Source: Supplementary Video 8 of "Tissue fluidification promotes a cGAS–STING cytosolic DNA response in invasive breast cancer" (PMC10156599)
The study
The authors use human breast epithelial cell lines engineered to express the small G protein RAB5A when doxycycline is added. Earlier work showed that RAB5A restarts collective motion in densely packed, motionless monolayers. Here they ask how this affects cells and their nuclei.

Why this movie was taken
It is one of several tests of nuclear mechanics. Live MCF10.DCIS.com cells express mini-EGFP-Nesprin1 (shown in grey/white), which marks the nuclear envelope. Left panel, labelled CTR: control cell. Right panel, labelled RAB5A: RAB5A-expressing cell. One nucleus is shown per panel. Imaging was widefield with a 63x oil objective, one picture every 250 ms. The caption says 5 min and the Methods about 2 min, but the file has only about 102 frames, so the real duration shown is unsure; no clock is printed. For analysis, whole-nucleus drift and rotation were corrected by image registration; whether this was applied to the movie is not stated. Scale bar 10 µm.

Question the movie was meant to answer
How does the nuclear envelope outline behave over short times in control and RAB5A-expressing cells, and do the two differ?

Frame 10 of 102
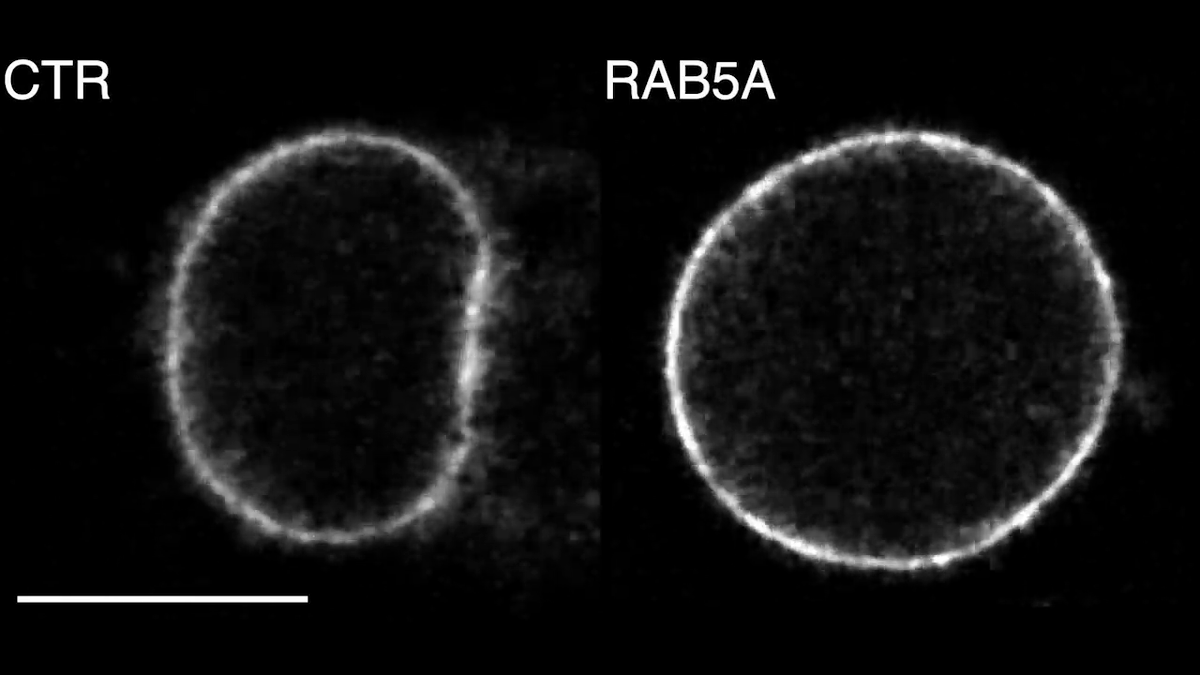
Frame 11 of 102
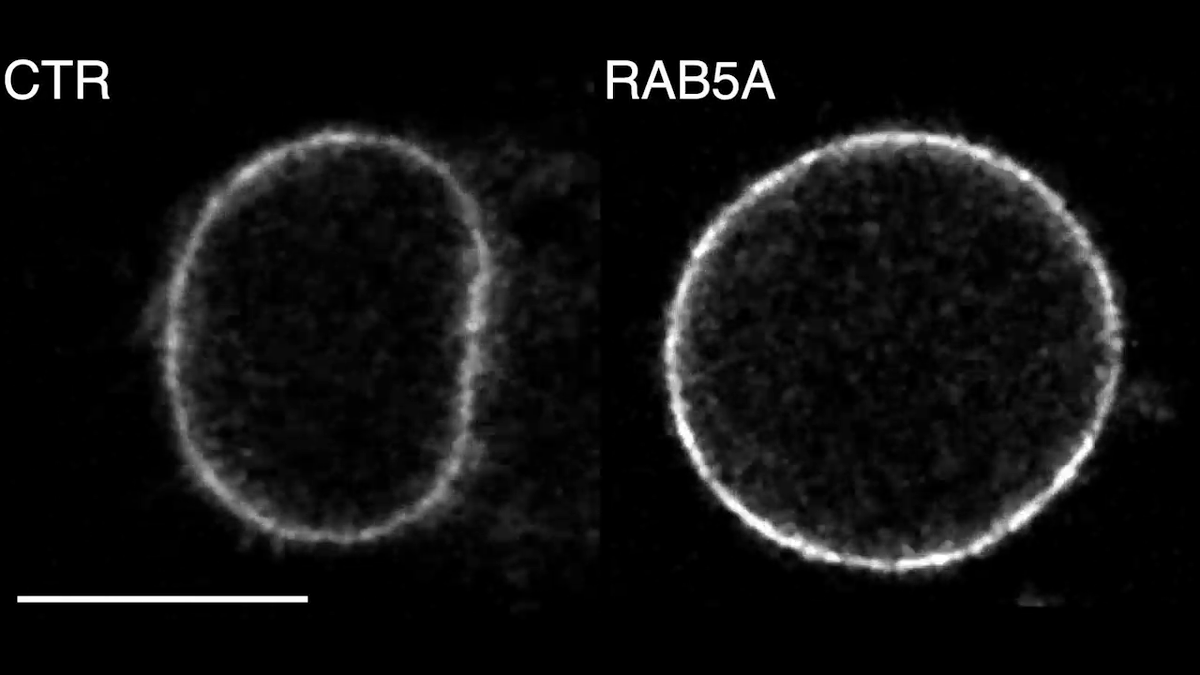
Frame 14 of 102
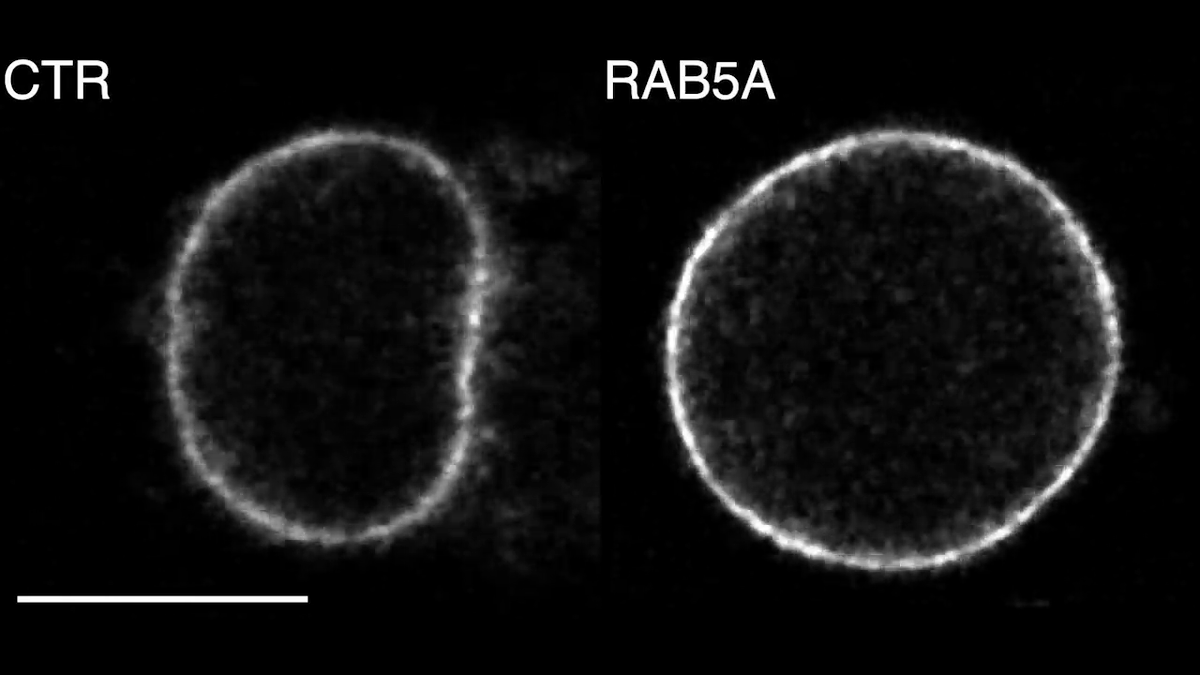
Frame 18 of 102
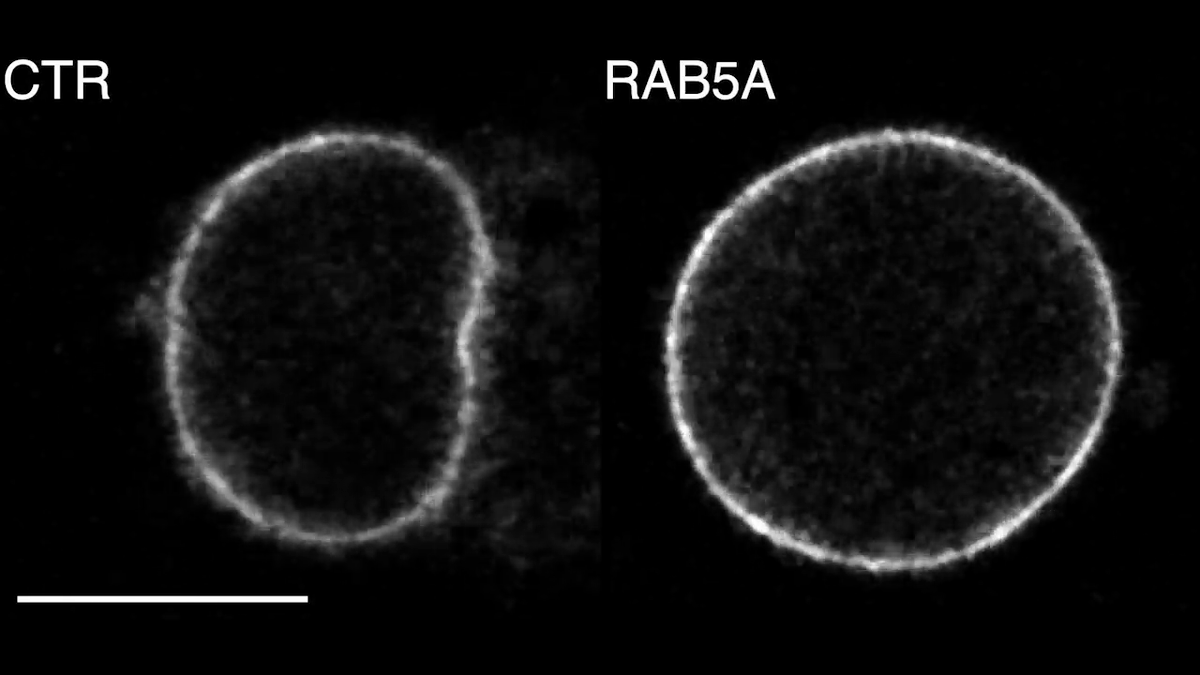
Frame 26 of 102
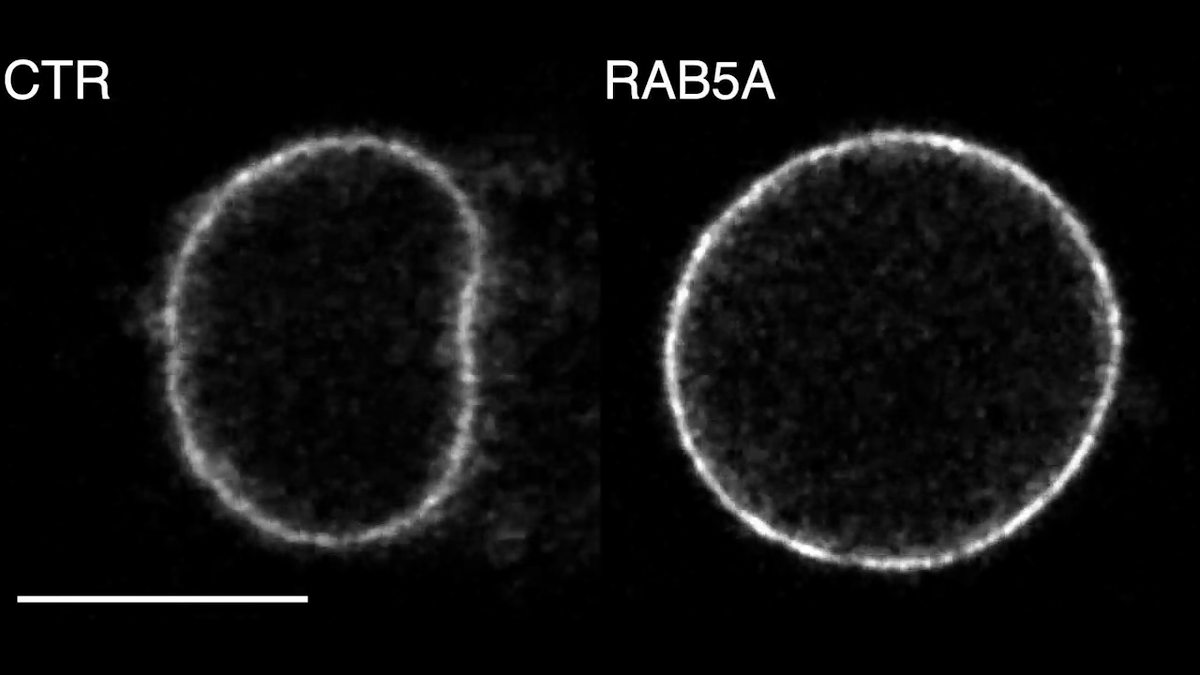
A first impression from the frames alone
An inward dent travels along the control envelope instead of relaxing where it formed. Seen: the dent sits below the middle at frame 14, is a notch near mid-height at frame 18, is deeper and higher at frame 21, and is almost gone under the upper shoulder at frame 24. The notes measured about 3.5 µm of travel at about 0.4 µm per frame, with depth rising to almost 0.5 µm. Established: thermal flicker of a membrane held by lamina and chromatin normally grows and decays in place, whereas motor cargo and sliding filaments move in one direction. Inference: a load dragged along the outer membrane, or an active wave in slack envelope. If frames are 250 ms apart the speed is about 1.5 µm/s, within motor range, but the frame interval is unsure. Only one clear traverse was seen.

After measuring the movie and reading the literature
Nuclear dent shifts sideways, then partly returns
In one control breast cell nucleus a single shallow inward dent shifted about 1.7 micrometres along the nuclear edge within about five frames and then faded as weak signal returned towards its start, but one event cannot show whether something was dragged along, neighbouring soft patches gave way in turn, or ordinary flicker happened to line up.

What is missing comes first. No movie here can test repetition, no filament or organelle was imaged, and the one test that might separate a sliding dent from a hand-off between two soft spots came out undecided. The claim therefore covers one event in one control nucleus.

The dent is real. On the flattened right side of the control nucleus the edge is nearly straight at frames 11-15, notched at 17-19, notched higher at 20-22 and almost straight by 24. Chord depth reaches 0.53 µm at frame 21.

The path differs from the first reader's. With nine tracer settings the dent sits still at frames 16-18, moves up about 1.7 µm over frames 19-23, and the weakening inward signal then goes back almost to its origin by frame 27. The 3.5 µm figure needs a shallow frame 14 feature that is followed by a jump.

Is the shift more than noise? None of 171 fixed dents injected on the same flank drifted upward as fast. Surrogates with the same shape modes but independent phases matched in 0-2.6% of runs at stricter thresholds and in 68% at the loosest. The event was picked by eye. I call the shift probable, its directedness unproven. In a whole-rim census, moving events in the control were 0 of 6, 2 of 5, 1 of 3 or 1 of 2, depending on threshold and shape correction; after correction only this one remains. The RAB5A nucleus had 0 of 3 at a lower threshold, and too few deep dents for a comparison.

What moves is unknown. Two fixed spots fit better than constant speed, but a dent free to move fits equally well, and the comparison rarely recovers true slides in synthetic data (7 of 20). The upper spot lags the lower by about five frames, significantly only in some rigid-corrected versions. A slack flank with neighbouring soft spots is my slight preference; chance alignment and a dragged load remain open, as does a slanted fold crossing the focal plane.

The paper measures only fluctuation size on eight line scans, plotted in Extended Data Fig. 5h. Transient inward dents are known in HeLa nuclei (the nearest paper) and after DNA damage, where they need microtubules. What is left as new is a sideways shift, seen once. A rim kymograph of the raw 4 fps nuclei behind Extended Data Fig. 5h, counting moving against fixed dents, would settle whether it is common.

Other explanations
(1) Chance sequence of ordinary shape fluctuations, about 30%. For: one post hoc event in one nucleus; 68% of surrogates match at the loosest threshold; rim-wide lag asymmetry has mixed sign and is of similar size in RAB5A. Against: 0-2.6% at stricter thresholds; 0 of 171 injected fixed dents drifted up as fast. (2) A sliding load on the outer membrane (organelle, centrosome, microtubule bundle), about 22%. For: free-position fit ties with two sites; about 1.4 µm/s if frames are 250 ms apart, within motor range (established knowledge). Against: dwell, shift and return rather than a run; no accompanying feature in the nesprin haze (correlation -0.08), a weak test because no cargo or filament was imaged. (3) Artefact of drift, registration, focus or tilt, about 8%. Against: rest of outline moves little, notch visible by eye, no repeated frames. For: a slanted fold moving through the focal plane would look the same; this cannot be tested in a single plane.

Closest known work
Nearest: PMC10338514 (Introini 2023, opened): fast imaging of HeLa nuclear outline, localized reversible inward dents in late G2 and early prophase, attributed to chromatin pinning and found away from microtubule bundles. Same: transient, local, inward, sub-second imaging. Left as new: lateral shift of one dent, not mentioned in the passages read; cell-cycle stage here unknown. PMC13751303 (Wallis, opened): transient local fluctuations after cisplatin, largest near the centrosome, abolished by nocodazole, reduced without KIF5B, mapped by angle over time; no lateral travel in passages read. PMC12174318 (opened): microtubule-linked invaginations, mainly fixed cells. PMC6335264 (opened): microtubules deform the nuclear membrane in tau-mutant neurons; no travelling dent in passages read. PMC12101784 and PMC13650492 seen as abstracts only. All passages were keyword extracts, not whole papers.

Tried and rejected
My first preference for hand-off over slide rested on a constant-speed mover; with position left free the models tie, and recovery tests show poor power. Inner-edge tracer: noisy, though similar at frames 20-23. Haze and rim brightness as cargo evidence: nothing follows the dent; one haze patch rises far more slowly over about 50 frames. Directional lag around the rim: mixed sign in both nuclei, so no general wave. Frames 51-57 as a second mover: lost after low-order shape removal. First model-fit script failed on syntax; last literature search refused for budget.

